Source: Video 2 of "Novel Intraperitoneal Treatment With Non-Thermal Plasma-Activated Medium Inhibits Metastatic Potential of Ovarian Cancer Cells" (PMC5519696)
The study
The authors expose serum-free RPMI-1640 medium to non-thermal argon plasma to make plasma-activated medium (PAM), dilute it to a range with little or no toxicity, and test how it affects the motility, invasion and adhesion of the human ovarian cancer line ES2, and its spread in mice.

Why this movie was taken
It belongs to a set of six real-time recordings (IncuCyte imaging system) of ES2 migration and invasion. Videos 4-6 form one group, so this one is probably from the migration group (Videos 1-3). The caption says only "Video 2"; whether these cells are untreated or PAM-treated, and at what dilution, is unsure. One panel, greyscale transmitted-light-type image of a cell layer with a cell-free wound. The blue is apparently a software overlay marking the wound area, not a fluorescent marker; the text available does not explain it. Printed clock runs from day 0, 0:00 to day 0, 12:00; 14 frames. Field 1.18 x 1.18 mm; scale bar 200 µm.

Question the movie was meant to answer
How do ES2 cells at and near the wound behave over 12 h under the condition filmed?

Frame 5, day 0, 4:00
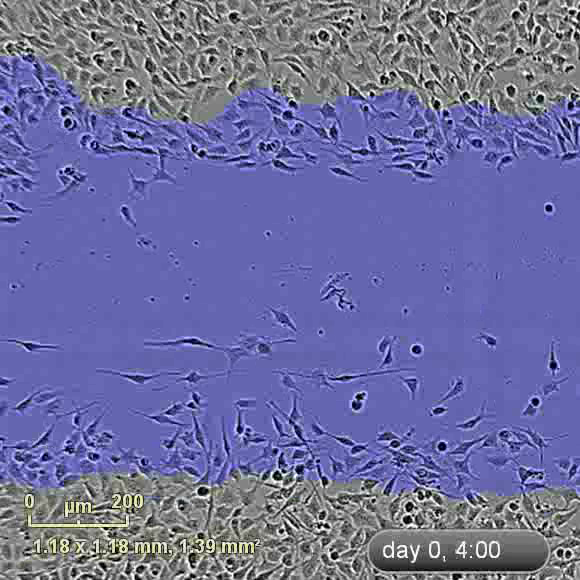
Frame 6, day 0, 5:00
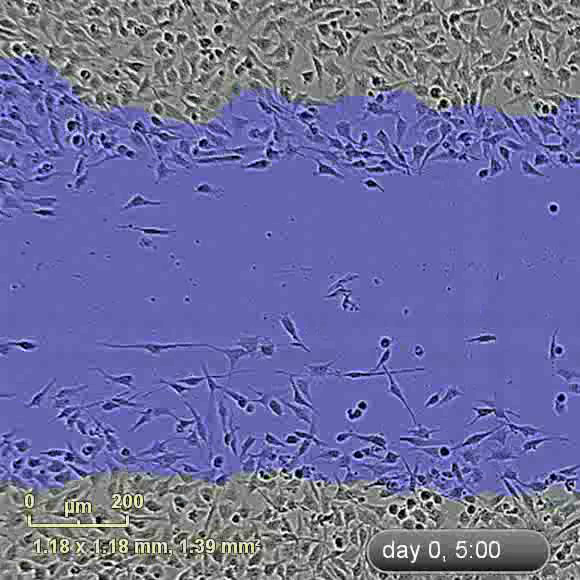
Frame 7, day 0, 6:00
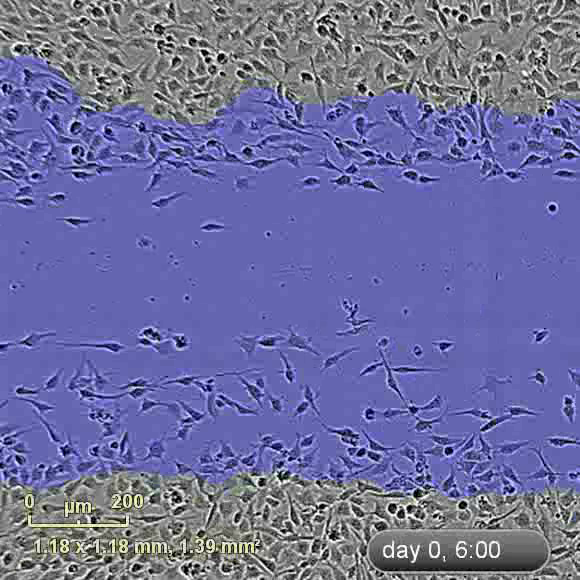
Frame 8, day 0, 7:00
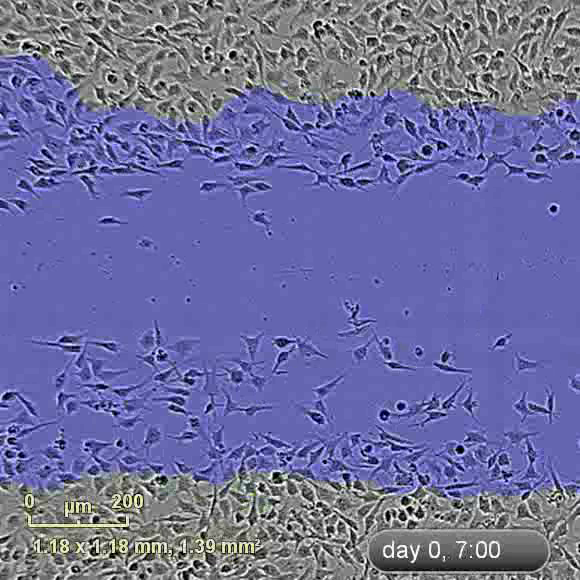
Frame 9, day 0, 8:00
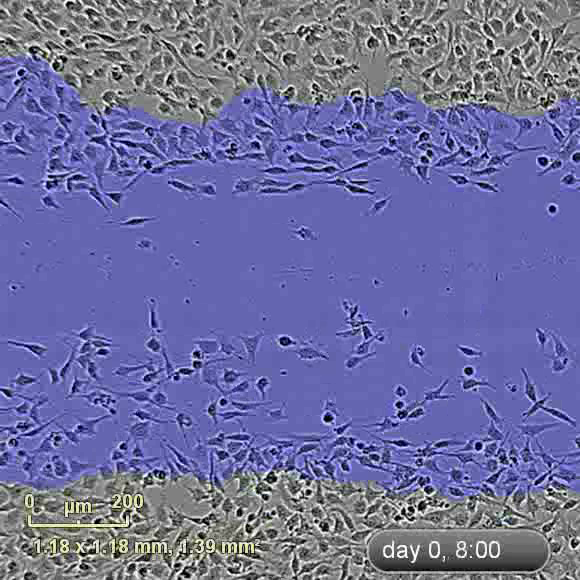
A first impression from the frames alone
The lower population's outer boundary stays pinned at one straight line for about 9 h while the zone behind it fills. Seen: by 3:00 the re-spread cells occupy a line parallel to the wound, a little below its middle. At 12:00 the outermost dense cells are still at almost the same level, although the zone behind has gone from sparse to crowded and single cells crawl tens of micrometres per hour. Only a few cells cross into the strip. A free front with motile cells behind it would be expected to drift outward. Inference: a substrate boundary (groove, ridge, or edge of fully stripped matrix) may trap cells at that line. This would make closure limited by substrate crossing rather than by motility, and it goes beyond the noted sideways alignment. Unbiased crawling with mutual contact guidance is the main alternative.

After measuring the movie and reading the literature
Stranded cells' outer edge stalls, then advances
In one scratch wound treated with 1:64 plasma-activated medium, the outer edge of a band of stranded cancer cells moved only about 10 micrometres in five hours while the space behind it filled, then advanced; whether a mark on the plate or undirected crawling held it there could not be decided.

The cause of this stall is untested: the wound floor was not imaged and hourly frames do not follow single cells reliably. The supplement identifies the movie as ES2 cells exposed for 30 min to 1:64 plasma-activated medium after a pin wound; Video 1 is the control and Video 3 the 1:8 dilution.

Seen, in one edge of one well: loose cells re-attach in the lower half of the wound, and by 3 h their outer edge lies near y = 339 px; at 9 h it is at 332 px. Between 4 and 9 h it advances about 10 um (-2 to 33). All five comparison fronts in this well and Videos 1 and 3 have larger estimates, 47 to 122 um, though only two intervals are clearly separate. Detections behind the edge rise from 18 at 3 h to 40 at 9 h. The edge then moves on, 33 um in all by 12 h. The stall therefore lasts five to six hours rather than nine, and it shows at low occupancy thresholds only. The line is ragged early and late and straightest at 8-9 h.

A barrier is not required. Steps at the rim are as often outward as inward (19% and 17% of 36 links), and a centred random walk from the 3 h cells contains the observed rim in 9 of 9 hours. The inference is that the edge marks where stranded cells landed. But this test is weak: it also contains Video 3's advancing lower front in 8 of 9 hours, and detects the opposite front's advance with only one of two linking distances.

A barrier is not excluded either. Just behind the rim, 15 links lean outward (33% against 7%); beyond it, 8 links lean inward (38% against 12%). Those counts are too small to decide. Cells near the rim lie parallel to the wound, more than in Video 3, and occupancy forms stripes. Against a groove, none is visible, the stripe test gives a similar early value in Video 3, and the rim coincides with a compression-block boundary and a faint static grey step that may sharpen it.

The nearest opened paper found grooves parallel to scratches and judged them no impediment to migration. The source paper plots only bulk wound density for this experiment. I put undirected crawling at about 50% and a substrate line at about 35%. Imaging the bare floor, filming at 5-10 min intervals and adding a removable-barrier gap would decide.

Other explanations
1) Substrate line, groove or edge of stripped matrix, about 35%. For: stall; long straight wound-parallel cells on one row; alignment 0.48 and 0.61 on rows 325-352 and 368-384 with -0.03 between them at 2-4 h; outward bias behind the rim but not at it, and beyond it (y 320-336, n=8) 38% inward against 12% outward (numbers too small to test); horizontal debris streaks near y 265-270; scratching can leave parallel grooves (PMC6718675). Against: no ridge seen at the rim in the median image, though a shallow groove could be invisible; 36 links at y 336-352 show no excess inward turning; the edge moves after 9 h; stripe test not specific: this movie R 0.29 at 3-5 h, p 0.002 (jitter) and 0.023 (uniform), 0.22 at 5-9 h (0.016, 0.122), 0.15 at 8-12 h (0.115, 0.502), while Video 3 gives R 0.32 at 3-5 h (0.01, 0.041).
2) Mutual or edge-parallel alignment of spindle cells, about 10% alone. For: Video 1 reaches about 0.3 near its lower front. Against: Video 3 stays mostly near 0.
3) Codec or camera artefact as the main cause, about 5%. For: edges are 1.3-1.4 times commoner at 8-px block boundaries, the rim near 336 px is a block boundary, and a faint static grey step lies at 336-368 px in frame 1. Against: dark-object centroids show little 16-px bias, and Videos 1 and 3 have the same blocks without the stall. It may sharpen rim and stripes.

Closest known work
Nearest opened: PMC6718675. AFM found grooves parallel to pipette and magnet scratches (160 and 250 nm relief against 40 nm unscratched), and the authors judged them no impediment to migration. Same: scratch-parallel marks considered as a migration influence. Differs: other tools, no stalled edge in the passages read. Left as new: only a temporary stall of one edge in one well, with no demonstrated groove.
PMC10464081 (opened): PTFE pin designed to avoid deep scratches that could affect migration; no stalled edge in the passages read.
PMC521074 (opened) and PMC6305394 (opened): scratch assay methods; nothing on pinning in the passages read.
Not opened, search abstracts only: PMC4506581 (IncuCyte closure as reaction-diffusion, closest to undirected crawling); PMC10709656, PMC3176770 and PMC5618285 (engineered grooves guide cells or slow sheets).

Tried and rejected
Drift and repeated frames: rejected. Codec blocks as sole cause: judged unlikely. Tilt scan: uninformative, stripes and rim are sharpest at 0 to -0.01, the image axis itself. Stripe periodicity: not decisive, Video 3 gives a similar early value and nine windows were tested without correction. Turning at the rim: no excess in 36 links, but neighbouring rows point the other way with 15 and 8 links. Random-walk nulls: not exceeded, with low power. Not run because the call limit was reached: a null with drift and arriving cells, manual tracks across the line, comparison of links lost at the rim.

